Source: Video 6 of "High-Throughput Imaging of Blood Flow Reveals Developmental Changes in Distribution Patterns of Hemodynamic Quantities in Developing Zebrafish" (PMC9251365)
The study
The authors film fluorescent red blood cells in living, anaesthetised zebrafish embryos and larvae, 2 to 6 days post-fertilization (dpf). From cell tracks and fluorescence intensity they estimate flow speed, vessel diameter, hematocrit (the fraction of vessel volume filled by red blood cells) and wall shear stress in the trunk vessels.

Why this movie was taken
It belongs to the validation experiments, which check the hematocrit, diameter and heartbeat measurements in fish injected with control or gata1 morpholino. This is fish C1, 2 dpf, control morpholino, Tg(gata1:dsRed);Tg(kdrl:EGFP). Red (dsRed) marks red blood cells; green (EGFP) marks endothelial cells, which line the vessels. Single panel, mid-trunk to tail; in the paper's images head is left and dorsal is up. Imaged at 80x magnification on a fluorescence stereomicroscope. The legend gives 100 frames per second, 2000 frames, played back at 100 fps; this file has 600 frames. The printed clock is too small to read reliably. No scale bar visible.

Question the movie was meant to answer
How are red blood cells distributed among the trunk and tail vessels of this fish, and how do they move?

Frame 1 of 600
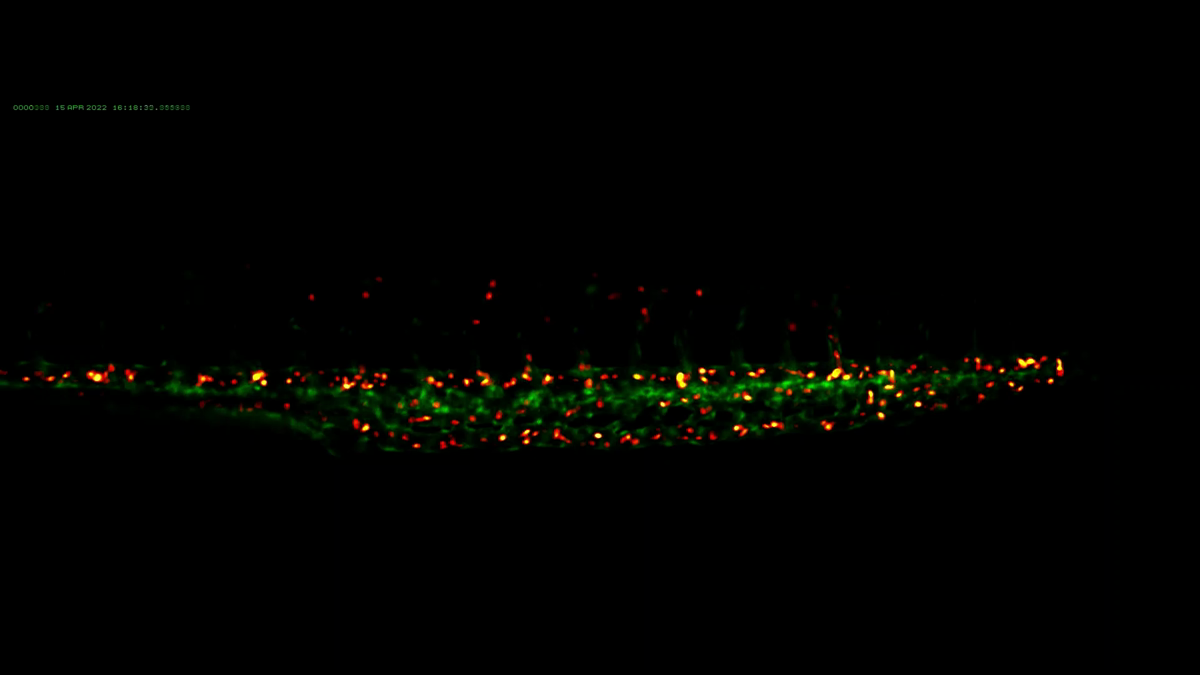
The trunk circulation of this 2 dpf fish is a simple loop. The heart drives primitive red blood cells tailward through the dorsal aorta and its continuation, the caudal artery. The cells turn back near the tail tip and return through the caudal vein plexus and the posterior cardinal vein. Side branches, the intersegmental vessels, run between the somites to the dorsal longitudinal vessel. The gata1 reporter marks red cells and kdrl:EGFP marks the endothelium, so hematocrit can be judged against the vessels that contain the cells. Gata1 is needed for erythroid maturation, and its knockdown depletes red cells; this control-morpholino fish should give the normal range.

Red cells are already plentiful but unevenly shared. They form a nearly continuous file along the artery to the tail tip, where the loop narrows. Behind the yolk extension they scatter through the plexus, whose endothelium forms a honeycomb of channels around unlabelled gaps, and many lie along its ventral edge. Only isolated cells occupy the faint intersegmental and dorsal vessels, probably because these are narrow, recently opened branches that draw little of the flow. The brightest spots are probably overlapping cells. One frame cannot show speed or direction; the spacing of separate cells is compatible with free circulation.

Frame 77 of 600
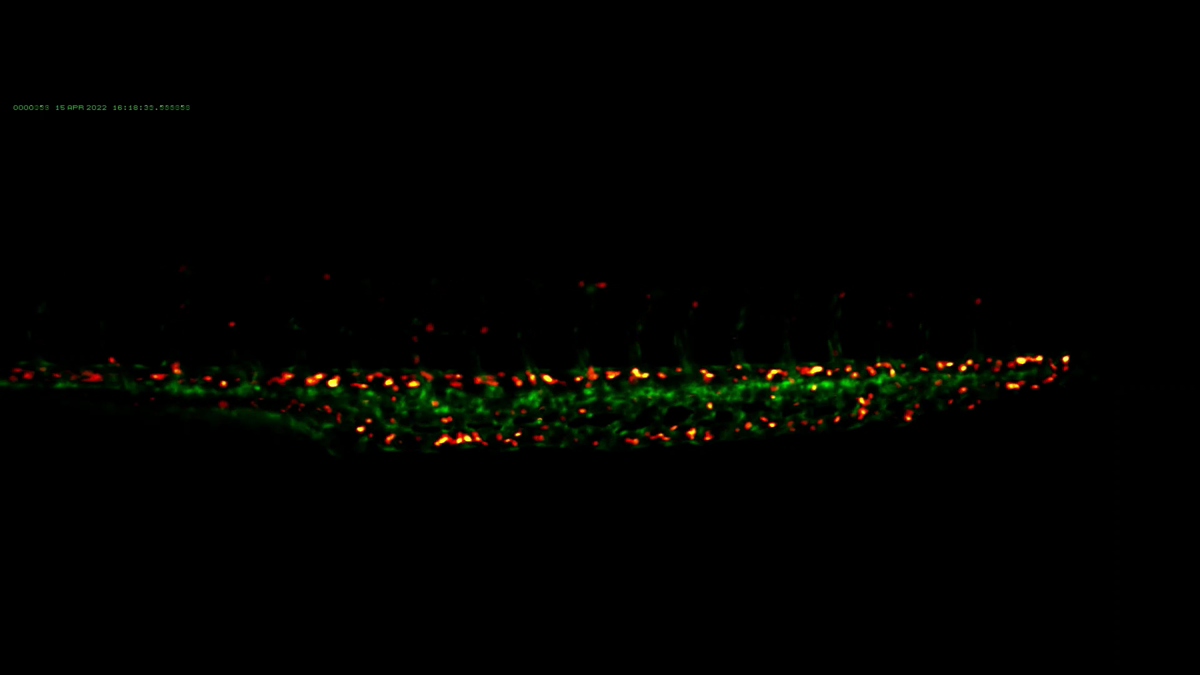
The heart drives red cells through the whole loop in regular pulses. Arterial cells glide tailward, slow almost to a stop and then surge on, about once every ten frames, which is near 2.9 beats per second if the file spans the stated 20 seconds of recording. The endothelial walls and plexus honeycomb keep their places while nearly all the red cells inside them are replaced, so the cells are moving, not the fish. The artery stays well filled, but its clusters and gaps keep changing, so local hematocrit fluctuates around a sustained supply. Cells are always present at the tail turn, which fits an open artery-to-vein connection.

A few gata1-positive cells stay put throughout while others stream past: one in an inner channel near the front of the plexus, one at the roof of the artery over the yolk extension and one beside the artery in the tail. These may be adherent red cells or erythroid precursors resident in the tissue.

Single cells or pairs climb some intersegmental vessels and descend others, so these branches already work as feeders and drains, though sparsely. In the tailmost branch a lone cell climbs mostly in short steps, one per beat, so even this slow branch feels the arterial pressure.

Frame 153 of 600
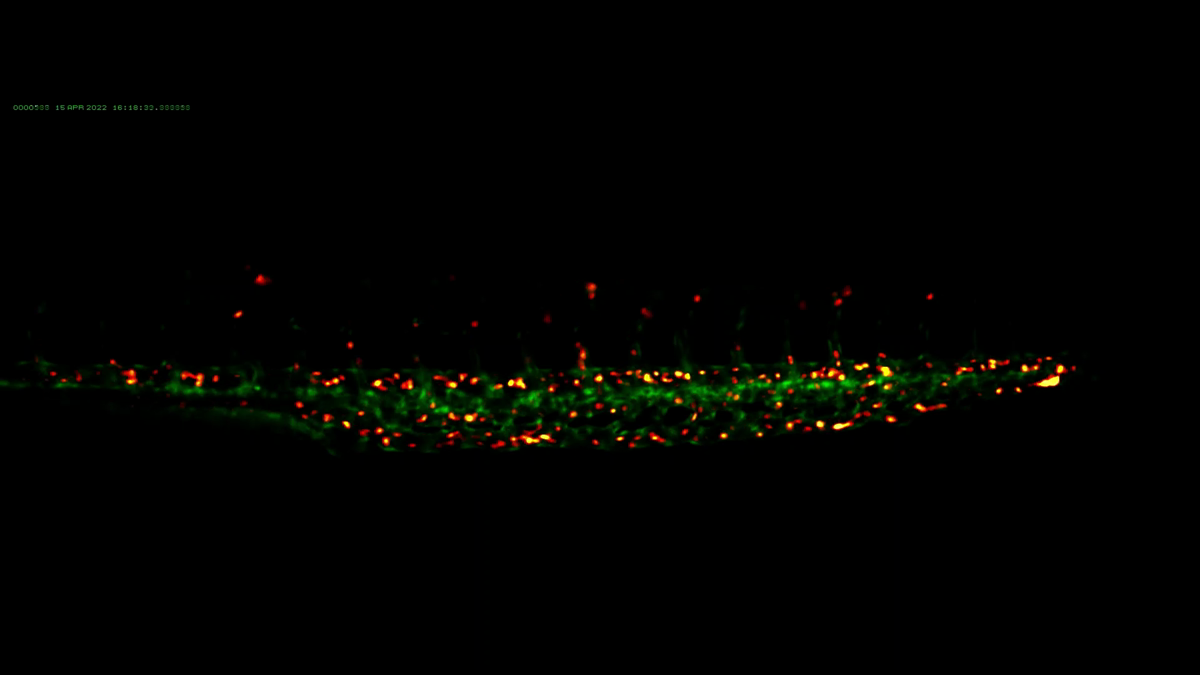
The circulation stays in a sustained, uneven steady state, but one red cell now becomes lodged in a tail drain. Around frame 109 a cell comes to rest where the branch just tailward of the best-filled tail branch meets the main vessels, and it stays there to the end of this stretch, rocking slightly with each heartbeat. It is a circulating cell that has stopped, probably at a narrow outlet, rather than a resident one. Fainter cells still descend in line with it, so either the outlet is only partly blocked or they use an overlapping vessel.

Elsewhere cells are continually replaced. The earlier bunch in the ventral plexus disperses, supporting a passing group over a clot. Short trains form along the ventral venous channels and a dense cluster gathers just past the tail turn, probably where cells slow or channels merge, though overlapping cells also brighten the signal.

The intersegmental vessels receive cells more regularly than the first note's "isolated cells" implied. A mid-trunk feeder takes in short columns that climb fastest during each arterial surge and creep between surges, while the vessels on either side carry cells down. Delivery is therefore intermittent, set by chance entry from the artery and by the pulse.

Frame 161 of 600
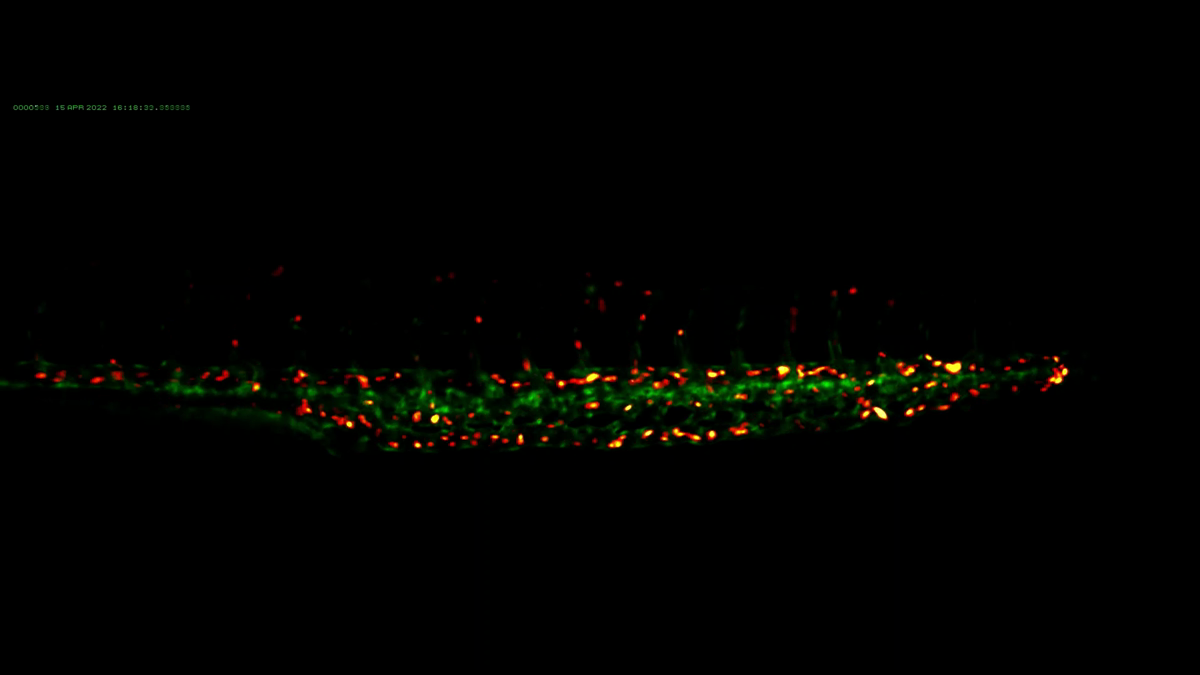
The heart drives red cells through the caudal artery in pulses, and one whole lull and surge can be followed here. A bright arterial group glides tailward ever more slowly, almost stops, then surges on, which fits ejection pressure fading late in the beat before the next contraction. The bright cluster seen past the tail turn travels headward along the ventral vein with a milder slowdown: it never stops, though its steps shrink to about a third and then lengthen several-fold. Across many beats, arterial speed varies more than tenfold and venous speed near the tail about threefold. Resistance and vessel compliance probably damp the pulse before the venous side, and the cluster's movement rules out a lodged clot.

In the tail, a pair of cells climbs one intersegmental vessel from the artery, hesitates with the arterial pause, then reaches the dorsal vessel in the next surge. Cells already there move headward and enter the neighbouring branch, where another cell had descended earlier. This pair of branches thus acts as an arterial feeder and a probable venous drain, although the drain's ventral junction is unresolved.

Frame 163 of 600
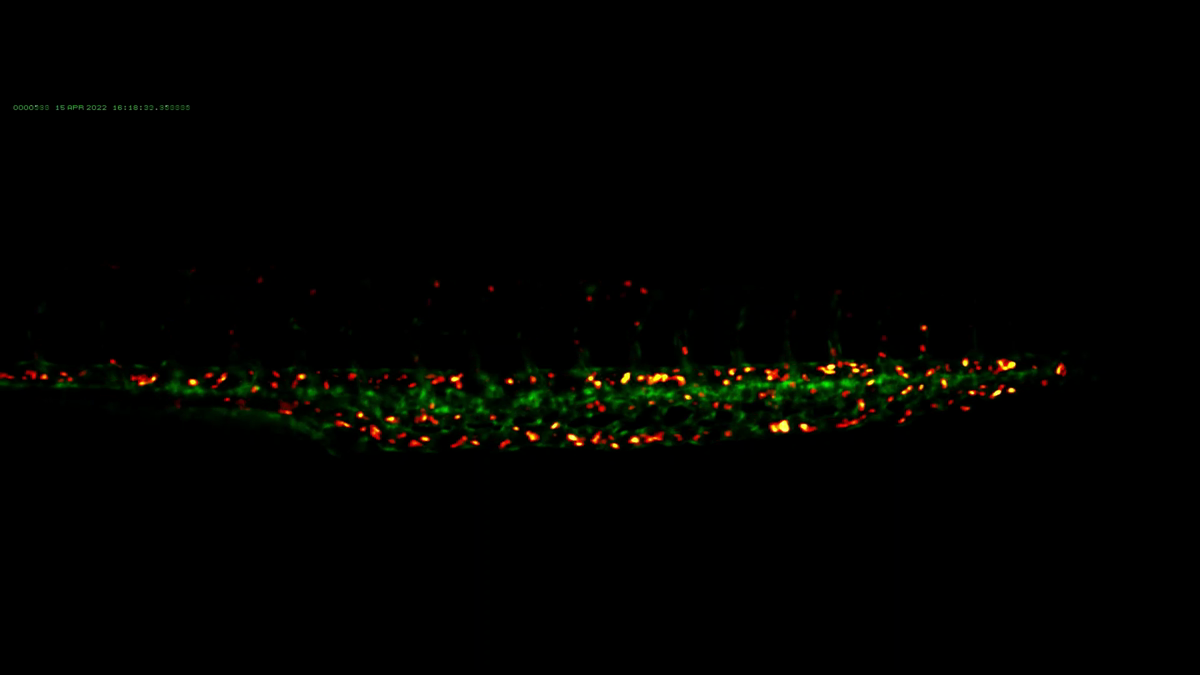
The circulation keeps its loop running, with red cells now seen rounding its far end. The cluster packed into the tail turn leaves headward along the ventral vein, so the artery connects directly to the vein there. A bright arterial group moves tailward without pausing, while the large venous cluster travels headward nearly twice as far. The artery is already slowing after its surge while the vein is near its fastest, so the pulse probably arrives in the vein slightly later than in the artery.

The feeder-drain arrangement repeats. Near the tail tip, one red cell climbs from the artery into an intersegmental vessel and a second follows. Farther headward, a pair descends another branch and merges with the crowded main vessels, while a dorsal cell drifts headward to replace it.

A few gata1-positive cells stay fixed, including the one at the base of a tail drain. That cell came to rest there after circulating, so it is a lodged red cell. The others, in the plexus and at the roof of the artery, may be adherent red cells or resident erythroid precursors.

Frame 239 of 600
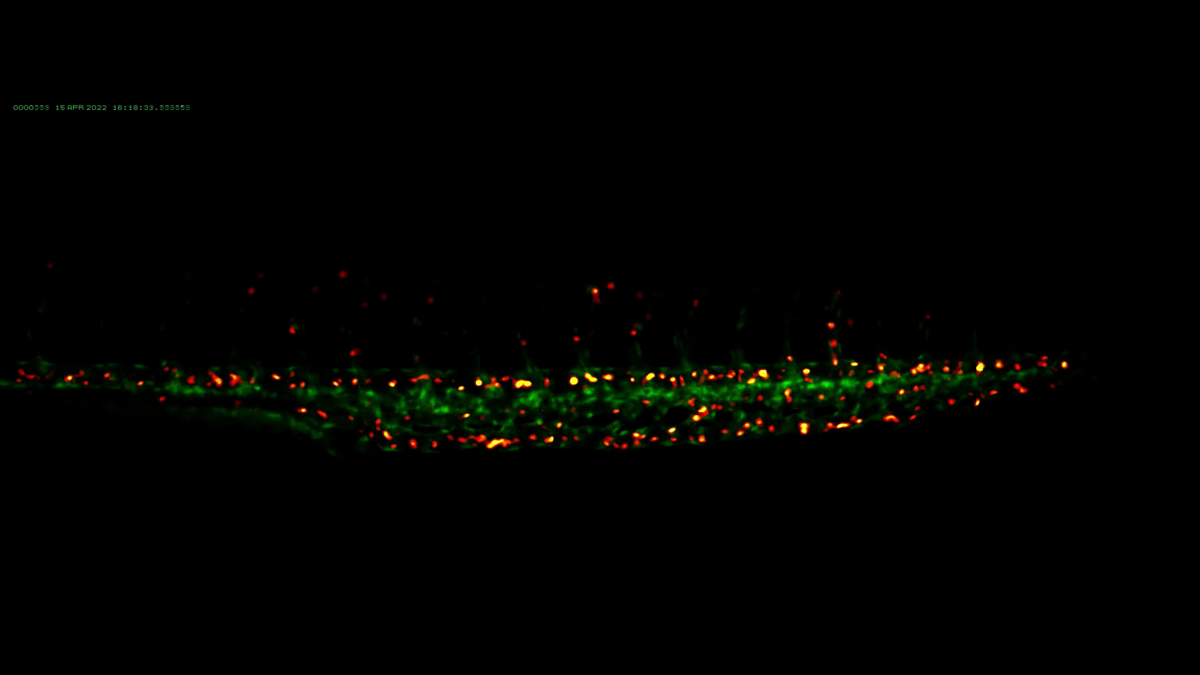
The circulation keeps supplying the whole loop, but its side branches share the red cells very unequally, partly because they do different jobs. Toward the tail, one feeder takes in cells from its arterial end in bursts, including a file of four or five, nearly empties around frame 223 and ends with a column of three. Its headward neighbour is a drain: a short group descends it and passes behind the artery before it nearly clears. The next branch headward is a slow feeder, whose single cell climbs mainly in the surges and takes over three beats to reach the top. The one beyond is a drain with almost no traffic. Differences in calibre, resistance or entry geometry probably decide how many cells each feeder receives.

In the plexus, small groups of cells curve around the unlabelled gaps in the endothelial honeycomb, so inner channels are perfused as well as the ventral route. Two long-held cells leave their places here, one in the front plexus and one at the artery's roof over the yolk extension, where it had stretched into a thin tether. They were therefore probably adherent cells that let go. The cell at the base of the tail drain stays lodged.

The tail turn alternates between crowded and sparse, ending sparse, probably as clusters and gaps in the artery arrive.

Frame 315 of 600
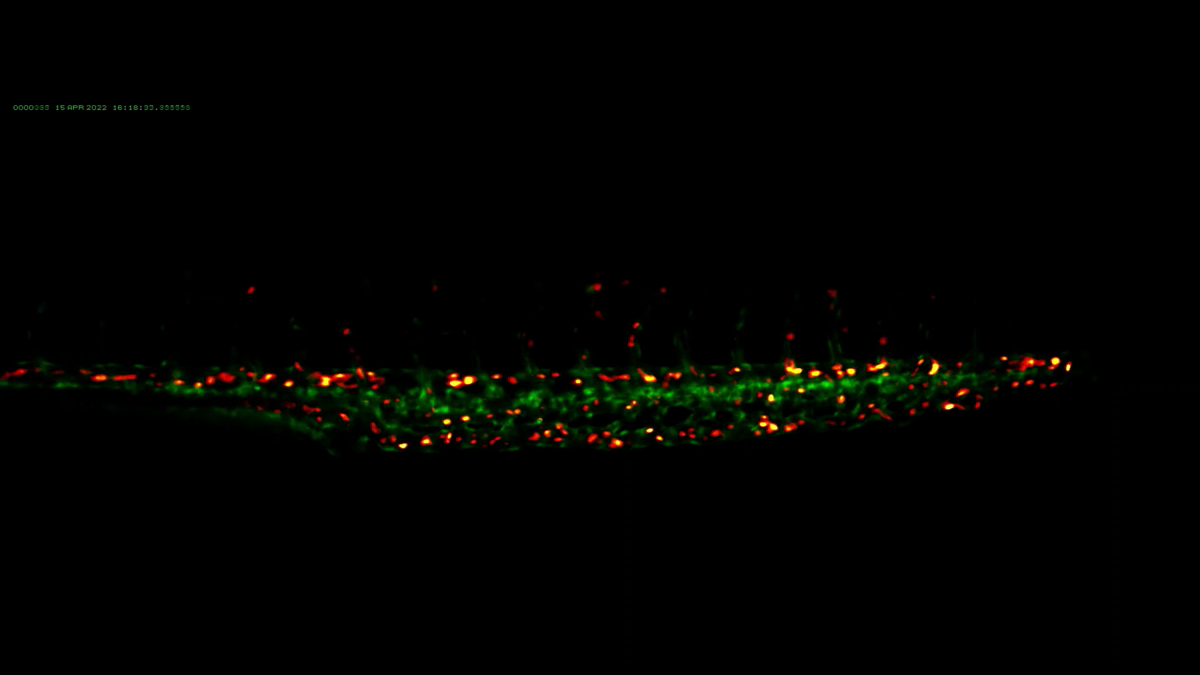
Red cells now block one trunk drain for several heartbeats. Just behind the yolk extension, two bright cells descending a drain stop around frame 266, one at its ventral end and one halfway up. A fainter cell sits between them, and all rock in place with each beat to the end of this stretch. The first probably plugs the narrow outlet. No new cells descend behind them, and the feeder that supplies this drain through the dorsal vessel receives almost none from about frame 254 until the end, although the artery beneath it stays full. The stalled drain probably raises resistance along the whole side loop; in other zebrafish, cells in these fine vessels are known to oppose the entry of more cells (PMC5747476). Another cell lodges near the base of the next drain until about frame 300. In the tail, by contrast, the cell held since about frame 109 slips free around frame 247, after some thirteen beats.

The favoured tail feeder, fed in bursts, empties, holds a pair near its dorsal end, and now carries only faint cells, while its walls persist. The tail turn refills, so its low hematocrit was transient. Arterial cells over the yolk extension are drawn out at the end, which fits faster flow blurring them during ejection.

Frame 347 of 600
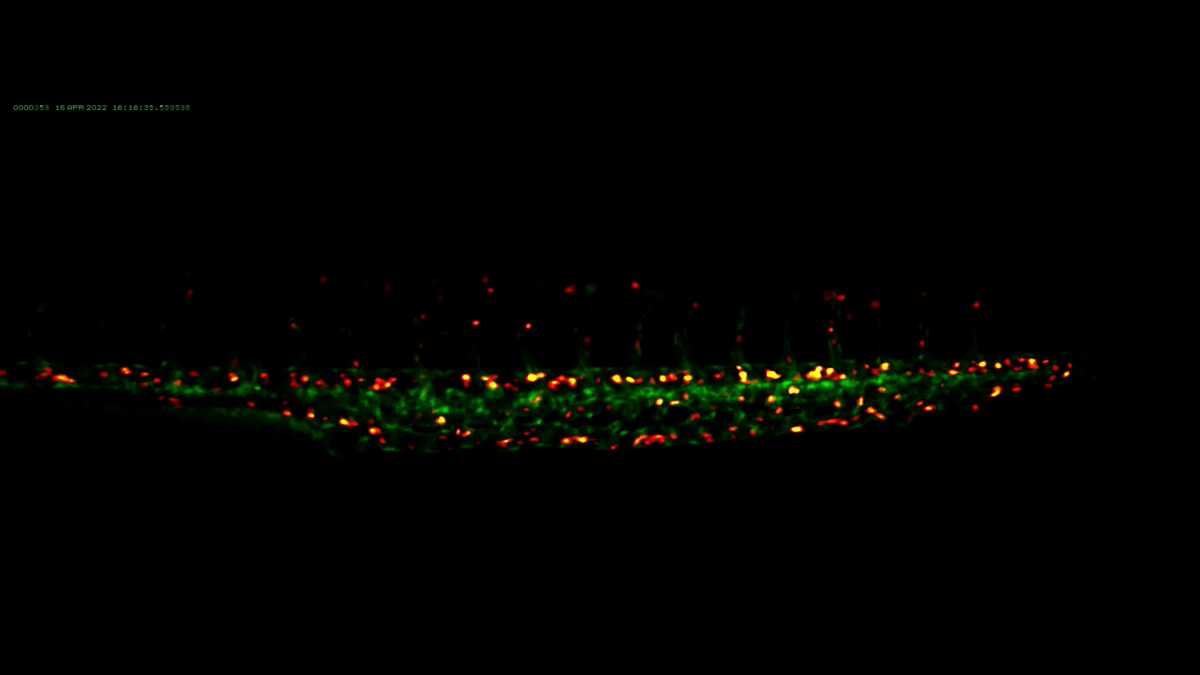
The blocked trunk drain clears and its loop begins to flow again. A cell enters the long-empty feeder around frame 315 and waits at mid-height through the lull. In the next surge, near frame 326, the two lodged cells in the drain are swept out ventrally and the waiting cell climbs to the dorsal vessel. The blockage lasted about six beats, so it was a reversible lodging rather than a lasting clot, and the pressure of a heartbeat probably finally pushed it through. Another cell descends the drain by the end.

The heart continues to drive the main loop in pulses. In the artery over the yolk extension, cells alternate between drawn out and round with each beat, about every ten frames, so the shape change reports speed blurring during ejection.

Other side branches carry cells more slowly, in both directions. One cell climbs the tailmost branch in distinct steps, moving with each surge and almost resting between. Over the yolk extension, cells descend a drain. The favoured tail branch refills: a column appears at its arterial end, then cells occupy its length and dorsal end, so its emptiness was a temporary gap in red-cell delivery.

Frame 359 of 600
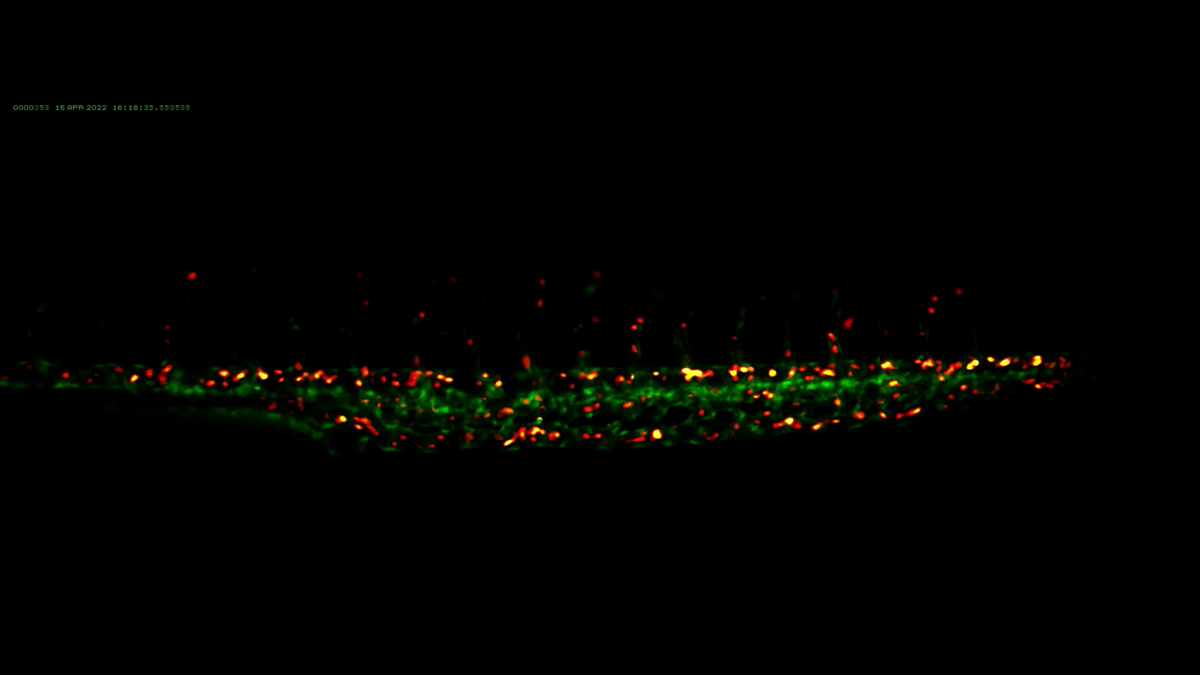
The intersegmental vessels divide into feeders and drains, and pulses reach even these slow branches. Over the mid-plexus, one red cell travels headward along the dorsal vessel, turns into an intersegmental vessel and descends behind another cell. The next drain headward also carries cells down. Descent is slow at first, then roughly doubles or more in both drains late in the interval.

At about the same time, the next branch tailward, nearly empty until then, takes in several cells from its arterial end, and they climb together. Near the tail, a pair climbs another feeder. The arterial cells surge at this moment too, so a pressure rise during ejection probably pushes cells into feeders and drives the drains faster.

One branch behaves differently: its cell descends, then almost stalls halfway and stays there through its neighbours' surge. Its driving pressure may be nearly balanced, or its lumen too narrow.

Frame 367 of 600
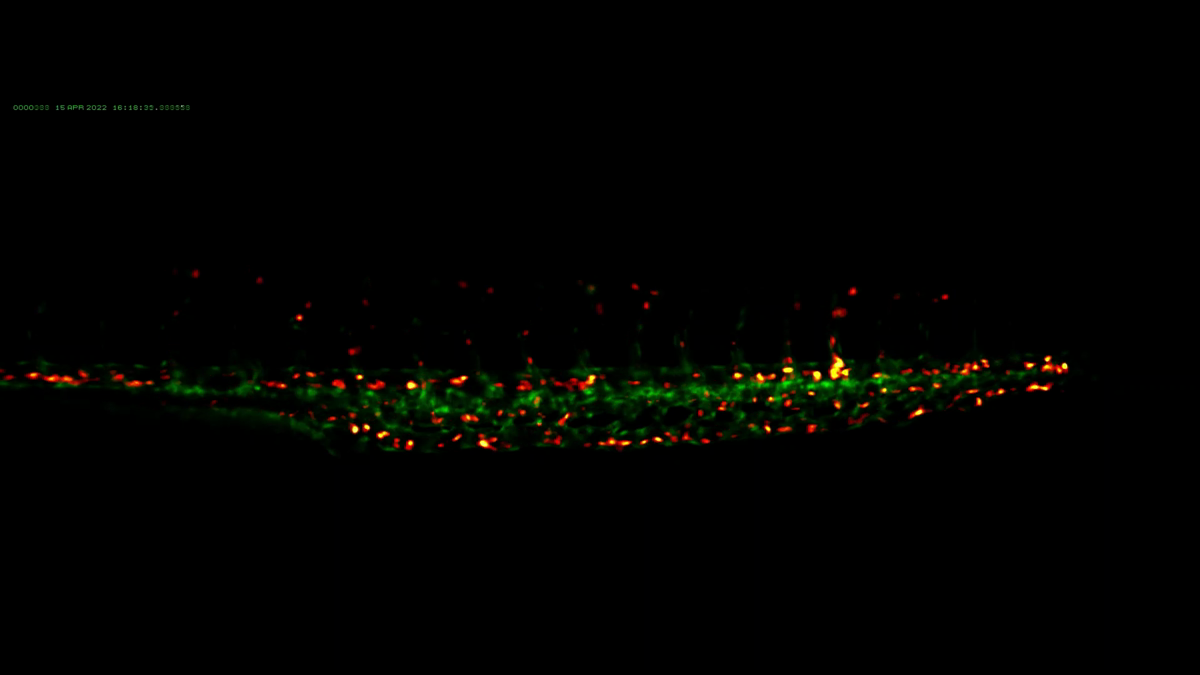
The arterial pulse now drives the side branches almost in step with the artery, which gives the timing the last note lacked. A bright red-cell group in the caudal artery creeps tailward, almost stops, then surges. In the favoured tail feeder, a pair climbs, hesitates as the artery slows, then moves on to the dorsal vessel. A cell descending a drain farther headward barely advances until its longest step, which comes with the surge. Pressure from ejection is therefore probably transmitted through the dorsal vessel as well as directly into feeders.

The surge also reloads the favoured feeder. An arterial train reaches its mouth and cells stack there, with one already inside, so its bursts reflect both pulse timing and the clustering of cells in the artery. Another cell in a neighbouring branch hardly moves, so flow there is very weak or the cell is held.

Arterial cells over the yolk extension, mostly round during the lull, are drawn out during the surge, strengthening the speed-blur explanation.

